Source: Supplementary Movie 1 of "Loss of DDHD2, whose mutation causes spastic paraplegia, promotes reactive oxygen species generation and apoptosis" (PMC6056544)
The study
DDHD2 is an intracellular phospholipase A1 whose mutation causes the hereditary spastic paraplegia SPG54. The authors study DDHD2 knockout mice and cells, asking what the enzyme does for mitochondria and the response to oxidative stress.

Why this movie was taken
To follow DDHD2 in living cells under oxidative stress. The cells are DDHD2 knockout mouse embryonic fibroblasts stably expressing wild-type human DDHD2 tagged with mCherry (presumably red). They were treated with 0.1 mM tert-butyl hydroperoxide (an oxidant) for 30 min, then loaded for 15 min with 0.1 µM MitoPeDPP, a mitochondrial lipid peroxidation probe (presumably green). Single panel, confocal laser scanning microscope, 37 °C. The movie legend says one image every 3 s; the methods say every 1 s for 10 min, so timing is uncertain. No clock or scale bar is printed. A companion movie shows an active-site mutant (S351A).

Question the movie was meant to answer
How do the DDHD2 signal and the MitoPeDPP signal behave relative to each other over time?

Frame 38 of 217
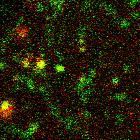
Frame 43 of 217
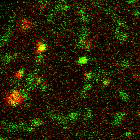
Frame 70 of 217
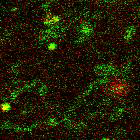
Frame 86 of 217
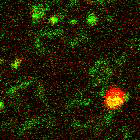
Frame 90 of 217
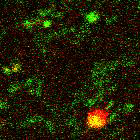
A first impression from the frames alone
The brightest MitoPeDPP bodies are compact and round, so the probe may report another organelle as well as intact mitochondria. Seen: the strongest MitoPeDPP signals are round bodies, and the large body is several thread-widths across; threads remain dim throughout. Round bodies also run faster and further than the threads rearrange. Inference: they may be swollen fragments, mitophagy intermediates, lysosomes or lipid droplets holding oxidised probe. Because mCherry survives in acidic compartments, DDHD2-mCherry there could be cargo under degradation and not active enzyme. This would change the meaning of co-enrichment.

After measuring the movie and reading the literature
Brightest oxidised-lipid probe spots are round, unidentified bodies
In the one stressed cell shown with working DDHD2, most of the brightest spots of a mitochondrial oxidised-lipid dye (22 of 27 tracked) are compact round bodies while thread-like mitochondria stay dim, but body size alone could explain the brightness and nothing in the data shows which organelle the bodies are.

The decisive test cannot be run: no organelle marker accompanies the probe in either movie, so what the round bodies are is untested.

What is seen, in one cell with wild-type DDHD2: 22 of 27 tracked bright MitoPeDPP objects are compact (some bodies may be counted twice). By detections, 81% of the brightest peaks are compact against 20% of dim ones, or 61% with a per-frame cut. The measured green body is about 0.75 um wide and threads about 0.4 um. Threads stay dim and fade slightly.

Several measurements go against the first reader. The one large DDHD2 body is not among the strongest probe signals; its green depends on focus and its red is clipped. Many probe-bright bodies are poor in DDHD2: 12 of 27 tracks have red/green below 0.4, and all 12 are compact. Bright bodies hold about a quarter of the probe signal. They travel further than recognisable threads over ten frames (11 vs 5 px), but most thread patches drop out of that measure and a matched one-frame test showed no clear difference.

The pattern does not repeat in the one other movie (S351A): 5 of 160 bright tracks are compact, and 11% of top peaks even in its least saturated frames. Crowding lowers that number, and Fig 7c contains short blobs as well as threads. Supplementary Fig 6c agrees in direction: dim and punctate with WT, bright and tubular with S351A. The probe plainly labels threads.

Brightness alone does not point to another organelle. In a simple optical simulation at equal dye concentration, a 0.7-0.9 um sphere peaks 2.8-4.1 times a 0.3 um thread; the movie gives at least about 3.5. With 0.4 um threads the model gives only 1.8-2.5, so enrichment is not excluded. t-BHP also rounds mitochondria in the paper's Fig 7a. Rounded mitochondria are the simplest inference (about 0.5).

A lysosomal or mitophagic reading (about 0.27) stays open: green sits on one side of the large red body, and mCherry can outlive its partner in lysosomes. Endogenous DDHD2, seen by antibody, also forms dots after oxidants, so dots are not only a tag effect.

The paper displays these bodies in Fig 7b and calls the probe-positive structures mitochondria without comment on shape. The caution is fair, the identity unresolved and the idea ordinary. Fig 7b labels fit one second per frame.

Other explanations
(1) Lysosomal or mitophagic bodies holding oxidised probe, mCherry as surviving cargo: about 0.27. For: green sits on one side of the one 1.35 um red body; mCherry persists in lysosomes and can be cleaved from its partner (PMC3931630); DDHD2-mCherry dots are already visible in Supp Fig 6c, whose legend mentions no t-BHP. Against: no lysosomal or LC3 marker; 12 of 27 bright tracks carry little red; antibody-stained endogenous DDHD2 also forms dots after oxidants (Fig 7a).
(2) Lipid droplets or dye aggregates: about 0.15. For: lipophilic perylene-type probe (background knowledge); green specks outside the cell outline in the S351A panel of Supp Fig 6c; compact low-red bodies. Against: droplet number unchanged by DDHD2 loss (Supp Fig 5 legend), which does not exclude droplets in general.
(3) Optical or display artefact alone: about 0.08. Focus, clipping and possible bleed-through distort the large body; isolated green bodies tracked over many frames are real.
(4) Single mitochondria-derived vesicles: unlikely; 70-120 nm (PMC3530470) against about 0.75 um here.

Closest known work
Nearest, opened: PMC6056544 (source): same movie; shows the compact probe bodies, reads MitoPeDPP as mitochondria. Left as new: only the count of compact bright bodies (22 of 27 tracks), that many carry little DDHD2, and the size-alone test. PMC3931630 (opened): mCherry fusions can be cleaved in lysosomes while mCherry stays fluorescent; same tag concern, different protein. PMC3530470 (opened): stress-made mitochondrial vesicles enriched in oxidised protein, sent to lysosomes; same idea, far smaller, cell-free. Abstract only: PMC12483125 (droplet peroxidation probe brighter in lysosome-engulfed droplets), PMC10145271 (t-BHP swells mitochondria), PMC11237105 (mitochondrial peroxidation and mitophagy), PMC9355652 (uses MitoPeDPP; the only hit for that name).

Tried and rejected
First automatic tracking of the large body locked on other spots before frame 181, discarded and redone with seeds. A single-seed green track jumped between objects before frame 149; only high-signal frames from 149 used. One-frame template matching showed no clear speed difference; longer-lag test with a null added. Tested whether equal probe concentration could give the brightness: yes for 0.2-0.3 um threads, not quite for 0.4 um. Tested bleed-through with the reddest small bodies: G/R down to 0.25-0.33 at frames 43-44, so it cannot be excluded. Added after review: per-object counts and a saturation-reduced comparison of both movies. Searches for MitoPeDPP in lysosomes, DDHD2 in autophagy and in lipophagy gave no direct match.

